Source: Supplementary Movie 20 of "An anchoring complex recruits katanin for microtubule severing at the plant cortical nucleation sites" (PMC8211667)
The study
The authors image living Arabidopsis cells, wild type and mutant, to ask what the proteins Msd1 and Wdr8 do where new microtubules form on existing cortical microtubules, and how they relate to the microtubule-severing enzyme katanin.

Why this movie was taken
It is the wdr8 mutant half of a wild-type/mutant pair on bundle-forming nucleation, where a new microtubule forms parallel to an existing one. It shows the cortex of an interphase cell, by the methods a cotyledon pavement cell. Green is mCherry-TUB6 (microtubules); magenta is GFP-KTN1 (katanin p60 subunit, in a ktn1-2 wdr8-1 background). Single panel, confocal. The printed clock runs from -30 s to 190 s, 2 s per frame; in the matching figure, time zero is set at microtubule nucleation. Scale bar 2 µm, from that figure. The movie's own description was not seen; its identity comes from caption and file order.

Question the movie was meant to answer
In a wdr8 cell, is katanin signal seen at a bundle-forming nucleation site, and what does the new microtubule do over time?

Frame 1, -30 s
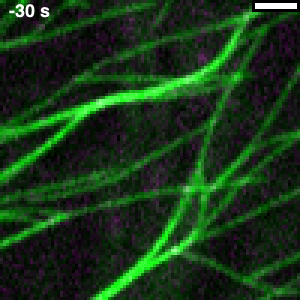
The cortex of this interphase pavement cell carries a microtubule array built without centrosomes. In plant cells, γ-tubulin complexes typically dock on the sides of existing microtubules and start daughters either as branches or, as is expected here, parallel to the mother, which thickens a bundle. Katanin, whose p60 subunit is KTN1, cuts microtubules at crossovers and frees many daughters from their nucleation sites. Msd1 and Wdr8 are known in other systems as partners that help target or anchor γ-tubulin complexes at minus ends. This cell lacks normal Wdr8 function, and its tagged KTN1 stands in for the mutated native copy, so the movie asks whether katanin still reaches a parallel nucleation site and whether the daughter stays put or is released.

At 30 s before nucleation, the array is well populated despite the mutation: strongly labelled tubulin cables, probably bundles, fork and merge, while fainter strands, perhaps single microtubules, run between them and cross. KTN1 is mostly weak and scattered, with a few brighter spots overlapping tubulin at junctions and crossovers, where katanin would be expected; some could be noise on dense bundles. No daughter can be identified yet, and one frame cannot show which ends are growing or whether any KTN1 spot is cutting.

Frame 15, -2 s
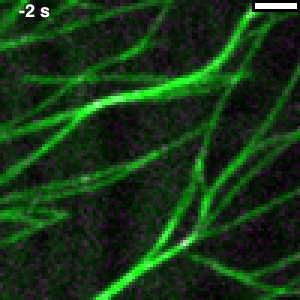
The array keeps turning over just before the marked nucleation, with growth and shrinkage side by side. One microtubule in the upper left extends steadily past a crossover, gaining about 2.4 µm in 28 s, roughly 5 µm/min and typical of plus-end growth. In the central pair, brighter tubulin labelling advances along a fainter strand, probably a microtubule growing parallel to it.

The strand crossing the central fork is lost. KTN1 flares at that crossover at -20 to -16 s, but the strand appears to retract from its far end through the crossover and back to a surviving stub, so plus-end catastrophe explains the loss at least as well as severing.

KTN1 also peaks at -26 s where a side strand meets the lower bundle. By -2 s the strand's base lies slightly away, which fits katanin release, though minus-end shortening is possible. KTN1 thus still visits microtubule junctions briefly without normal Wdr8. The parallel daughter cannot yet be singled out.

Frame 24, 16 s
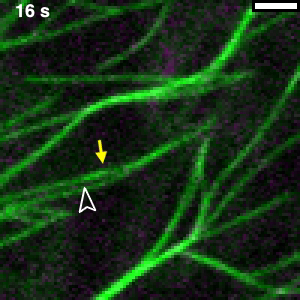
A daughter microtubule is now growing parallel to its mother in the central pair. From the marked nucleation site (arrowhead), a short stretch of brighter tubulin lengthens along the upper strand of the pair. Its marked leading end advances about 0.7 µm from 2 to 16 s, roughly 3 µm/min, as expected of a plus end, while its origin has not visibly moved. A KTN1 spot sits on this site at -2 s, is fainter at 0 s and is gone by 2 s. Katanin may therefore have visited as nucleation began, though one weak flicker is thin evidence, and there is no sign of release yet.

At the upper-left crossover, one microtubule of an overlapping pair undergoes catastrophe. Its shrinking end comes down the strand from above, passes the crossover around 12–14 s and runs on at about 16 µm/min. A second microtubule, growing more slowly along the same line, is left behind with an exposed tip. The gap that opens is the distance between these two ends and needs no katanin cut. The strand above the central fork also disappears down to a stub, probably by depolymerization.

A brighter tubulin end runs along the side strand at roughly 6 µm/min and reaches the lower bundle by about 10 s, so a growing plus end closes the small gap there.

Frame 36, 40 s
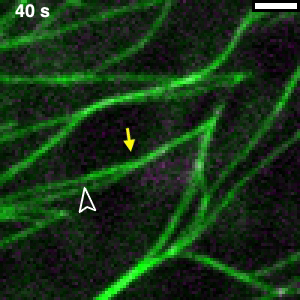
The daughter keeps polymerizing along its mother. Its marked leading end advances steadily by about 1.4 µm in 24 s, roughly 3.6 µm/min, consistent with sustained plus-end growth. The shared tubulin signal makes its exact ends hard to see, but its origin shows no clear displacement, and no distinct KTN1 spot persists at the nucleation site. The daughter therefore probably remains tethered, with no sign yet of katanin-mediated release.

Elsewhere, the upright microtubule grows into the mother's far end and then past it, making a new contact. KTN1 overlaps tubulin where this strand meets its neighbour at 40 s, but no cut follows yet. The diffuse KTN1 patches between microtubules are probably cytoplasmic rather than severing sites.

In the upper left, the catastrophe runs on and removes the rest of the lower strand. The slower-growing microtubule left behind reaches the strand it was approaching by about 28 s, turns along it and extends about 1 µm further by 40 s, so this shallow encounter ends in bundling. A side branch on the lower bundle retracts from its free end by over 4 µm, which fits catastrophe.

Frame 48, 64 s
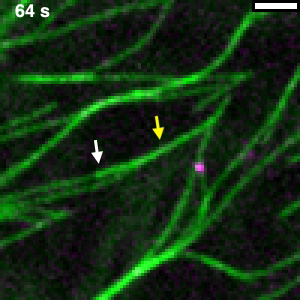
The daughter has now left its nucleation site, and it does so without a visible katanin visit. From about 48 s its marked trailing end, presumably the minus end, moves away at roughly 3 µm/min, leaving fainter tubulin labelling behind it, where the mother probably remains. Its leading end keeps advancing at about 3.7 µm/min, so the daughter stays near 3 µm long while travelling along the mother. Treadmilling after release fits, although without fixed marks in the lattice, sliding cannot be excluded. No distinct KTN1 spot marks the site around departure. The minus end may therefore have lost its anchor, perhaps because Wdr8 is missing, but katanin too faint or brief to detect remains possible.

KTN1 is clearly detectable elsewhere: a bright spot persists at the upright microtubule's junction from about 42 s. One filament of this strand is lost in a moving front. Tubulin dims first near the mother at 44–48 s, then at the KTN1 spot around 52 s, and then down the left path to the lower bundle by about 62 s, at over 20 µm/min. Loss that starts beyond the spot and runs through it fits plus-end catastrophe, so this KTN1 need not be cutting.

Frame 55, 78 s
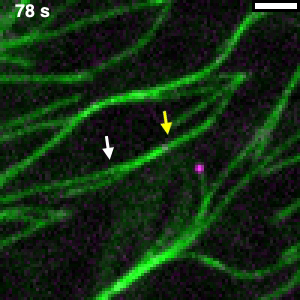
The released daughter keeps travelling along its mother at nearly constant length. Its marked trailing end moves about 0.5 µm in 14 s, roughly 2.3 µm/min, and its marked leading end advances at about 2 µm/min, although overlap with the mother blurs the true tip. The daughter stays just under 3 µm long, so loss at one end nearly matches addition at the other, still favouring treadmilling over net growth. From 74 s a weak KTN1 signal overlaps tubulin near the leading end, well away from the original nucleation site. It cannot explain the release, and no cut is visible there.

The upright strand's remaining filament follows the first into depolymerization, retracting from the mother at about 62–66 s, through the bright KTN1 spot by about 70 s and down the left path to the lower bundle. The order again fits plus-end catastrophe. KTN1 stays behind at the tip of the remaining faint strand, perhaps marking a severed end or a nucleation site.

Two more catastrophes begin nearby: the long strand crossing the upper bundle retracts over about 8 µm, and from about 75 s the lower strand of the central pair shrinks toward the daughter. Other ends extend at about 5 µm/min, including a fine strand above the mother, so polymerization remains active in the mutant.

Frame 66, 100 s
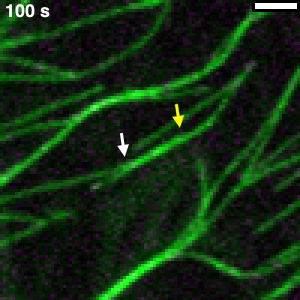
The daughter keeps travelling along its mother and now starts to lengthen. The tubulin edge at its leading end advances about 1.3 µm in 22 s (3.6 µm/min), ahead of the mark's 1.8 µm/min, while its trailing end recedes at no more than 2 µm/min. Plus-end addition therefore outpaces minus-end loss, and the daughter reaches about 3.3 µm, although overlap with the mother leaves some uncertainty. The weak KTN1 overlap near its leading end is gone by about 82 s with no break left behind. Another brief overlap on the daughter at 94 s also leaves it intact.

The lower strand of the pair shrinks at nearly 20 µm/min until about 86–88 s, retracting toward the daughter's trailing end, and then regrows about 0.5 µm. This is a catastrophe followed by rescue. Its dynamic end points the opposite way from the daughter's plus end, so the two are probably antiparallel.

The bright KTN1 spot on the upright strand's remnant disappears between 86 and 90 s, yet the strand survives and its tip then extends slightly. That weakens the idea that KTN1 was marking an unstable cut end; it may have sat at a junction or nucleation site.

The fine strand above the mother grows about 2.3 µm, roughly 6 µm/min, toward the daughter's trailing region. Meanwhile, the strand bridging the mother's far end and the upper bundle retracts from its tip.

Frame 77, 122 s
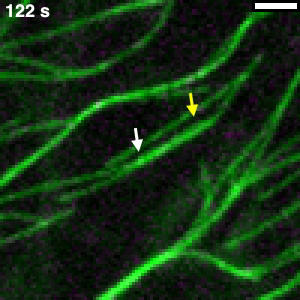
The daughter keeps moving along its mother while elongating. The tubulin edge at its leading end advances about 1.4 µm in 22 s (3.8 µm/min) and now lies about 1 µm ahead of the mark, while its marked trailing end recedes at about 1.9 µm/min. The daughter reaches about 4 µm, so this is treadmilling with plus-end growth in excess of minus-end loss. No KTN1 spot follows the trailing end. A faint overlap near the leading end at 108 s is fleeting and leaves no break.

The rescued lower strand keeps regrowing, about 1.8 µm at nearly 5 µm/min. KTN1 marked its tip at 100 s but then disappears. The fine strand above the mother grows past the daughter's trailing end in the opposite direction, making a probably antiparallel pair.

Late in the interval, an upper-left strand is lost over about 4 µm, probably by catastrophe, while a strand on the right extends. Growth and loss thus remain vigorous without normal Wdr8.

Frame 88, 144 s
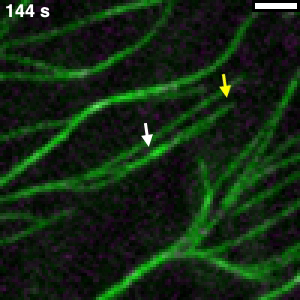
The mother appears to depolymerize, leaving much of the daughter to stand alone. Between 130 and 134 s the strand continuing beyond the daughter's leading end vanishes. The loss then sweeps back along the overlap at about 17 µm/min, so that by 140–144 s tubulin is dim along the daughter's front portion and bright only near its trailing end. That is the course of a plus-end catastrophe in a mother growing the same way as the daughter. The fainter strand that still advances is probably the daughter, which no longer needs this partner there as a track.

The daughter's leading tubulin edge gains about 1.2 µm, just over 3 µm/min, much as before the mother's loss; the mark jumps further only because it had lagged. The trailing end recedes at about 1.5–2 µm/min, so the daughter keeps lengthening, to about 4.5 µm. No distinct KTN1 spot accompanies either daughter end or the mother's loss.

Nearby, the regrown lower strand meets its neighbour at a shallow angle and bundles with it, while a right-hand strand extends roughly 1.6 µm into the lower junction.

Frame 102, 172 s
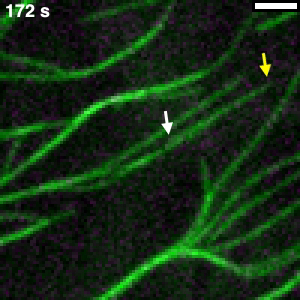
The daughter continues net elongation, with plus-end growth clearly outpacing minus-end loss. The tubulin-labelled leading end advances about 1.8 µm in 28 s, roughly 4 µm/min, slowing in the last few seconds, while the trailing end recedes about 1.1 µm (2.4 µm/min). The daughter therefore reaches about 5.3 µm, up from about 4.5 µm. It keeps growing with no visible mother ahead of it, probably guided by its own attachments to the plasma membrane.

Behind it, the backward sweep of loss stops just short of the pair's meeting point at about 150 s, leaving almost a gap behind the daughter until about 162 s. Tubulin then extends again from the place where loss stopped, at roughly 3–4 µm/min, and reaches the daughter's trailing region by 168–172 s. The mother was probably rescued there and regrows as a follower, although a different filament could do the same. No persistent KTN1 spot follows either end; one beside the daughter around 166 s is brief and off the tubulin.

Elsewhere, the upper bundle's far arm dims progressively over about 3.4 µm, as if one filament depolymerizes beside a survivor. Tubulin labelling advances along the lower-left strand, probably a microtubule growing in parallel.

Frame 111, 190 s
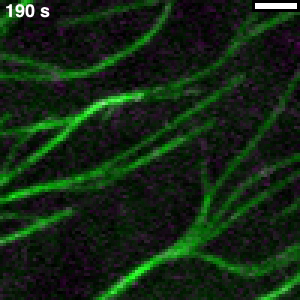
The daughter's life ends here: net elongation gives way to collapse from both ends. Its leading end stalls until 178 s, then retracts at roughly 5–7 µm/min, consistent with plus-end catastrophe. The marked trailing end recedes far faster, about 2.9 µm from 178 to 184 s, leaving a remnant near 1.5 µm that is gone by 186 s.

That rear loss, close to 30 µm/min, is surprisingly fast for minus-end shortening and matches the plus-end catastrophes seen elsewhere in this cell. The follower filament overlaps the daughter's rear and survives, so it may have hidden the true end; a break within the daughter is also possible. No KTN1 spot stands out along the disappearing stretch, so katanin severing is unsupported.

Nearby, one upper-bundle filament shortens by about 3 µm beside a survivor, and a right-hand strand retracts from the lower junction, while the lower-left strand grows at about 4 µm/min. Without normal Wdr8, this daughter was released, travelled and disappeared, with no convincing katanin signal at its departure; one event cannot establish that Wdr8 loss caused it.

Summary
Plant cortical arrays build and remodel themselves without centrosomes: γ-tubulin complexes start daughters on existing microtubules, katanin can free them, and growth and shrinkage at the ends reshape the array. Here, without normal Wdr8, a daughter nucleated parallel to its mother at 0 s. Its leading end grew at roughly 3–4 µm/min almost throughout, while its origin stayed put until about 48 s. The trailing end then left the site and receded at around 2 µm/min overall. The daughter travelled along the mother, near 3 µm long until about 78 s and then lengthening to about 4 µm by 122 s. Treadmilling with plus-end growth in excess of minus-end loss fits best. The mother shrank back past the daughter at 130–150 s, yet the daughter kept growing to about 5.3 µm by 172 s. It then collapsed and was gone by 186 s; the strand remaining along its path at 190 s is a follower, probably the rescued mother. Elsewhere, catastrophe, rescue and bundling continued throughout, with no clear severing event.

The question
Partly answered. KTN1 was not convincingly seen at the bundle-forming site: one weak spot lay on it at -2 s and faded by 2 s, none persisted after nucleation, and none marked the departure around 48 s. The 40 s frame shows the daughter still at its origin; 78 s shows its trailing end displaced, with weak KTN1 only near the leading end. The preceding movie, apparently the wild-type partner, looks different: a KTN1 spot stays at the nucleation site for most of the daughter's growth before the daughter departs. The mutant daughter grew, detached, travelled, elongated (78–172 s) and disappeared (by 186 s). Overlap with other filaments blurs its ends, and brief or faint KTN1 could be missed. One event in each cell cannot show that Wdr8 loss caused this.

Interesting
1. The daughter outlived its mother's front portion, growing on along a similar line at an unchanged rate (130–172 s). It may carry its own membrane attachments. Moderately confident, since a dim mother could remain; test with single-microtubule imaging and plus-end (EB1) and membrane-linker markers.

2. A bright KTN1 spot sat on the upright strand from about 42 s while two filaments in turn depolymerized through it from beyond (44–78 s). It stayed at the remnant's tip and vanished by 90 s, while the remnant survived. Katanin may sometimes bind without cutting, or mark a cut end or nucleation site. Confident about the persistence, not its meaning; test with a γ-tubulin-complex marker and severing-dead KTN1.

3. The daughter's trailing end receded at around 2 µm/min for over two minutes, then lost about 2.9 µm in 6 s (178–184 s), as fast as plus-end catastrophes elsewhere. This could mean a lost minus-end stabilizer, an internal break or a hidden end. Low confidence; test with faster imaging, photobleached lattice marks and a minus-end marker.

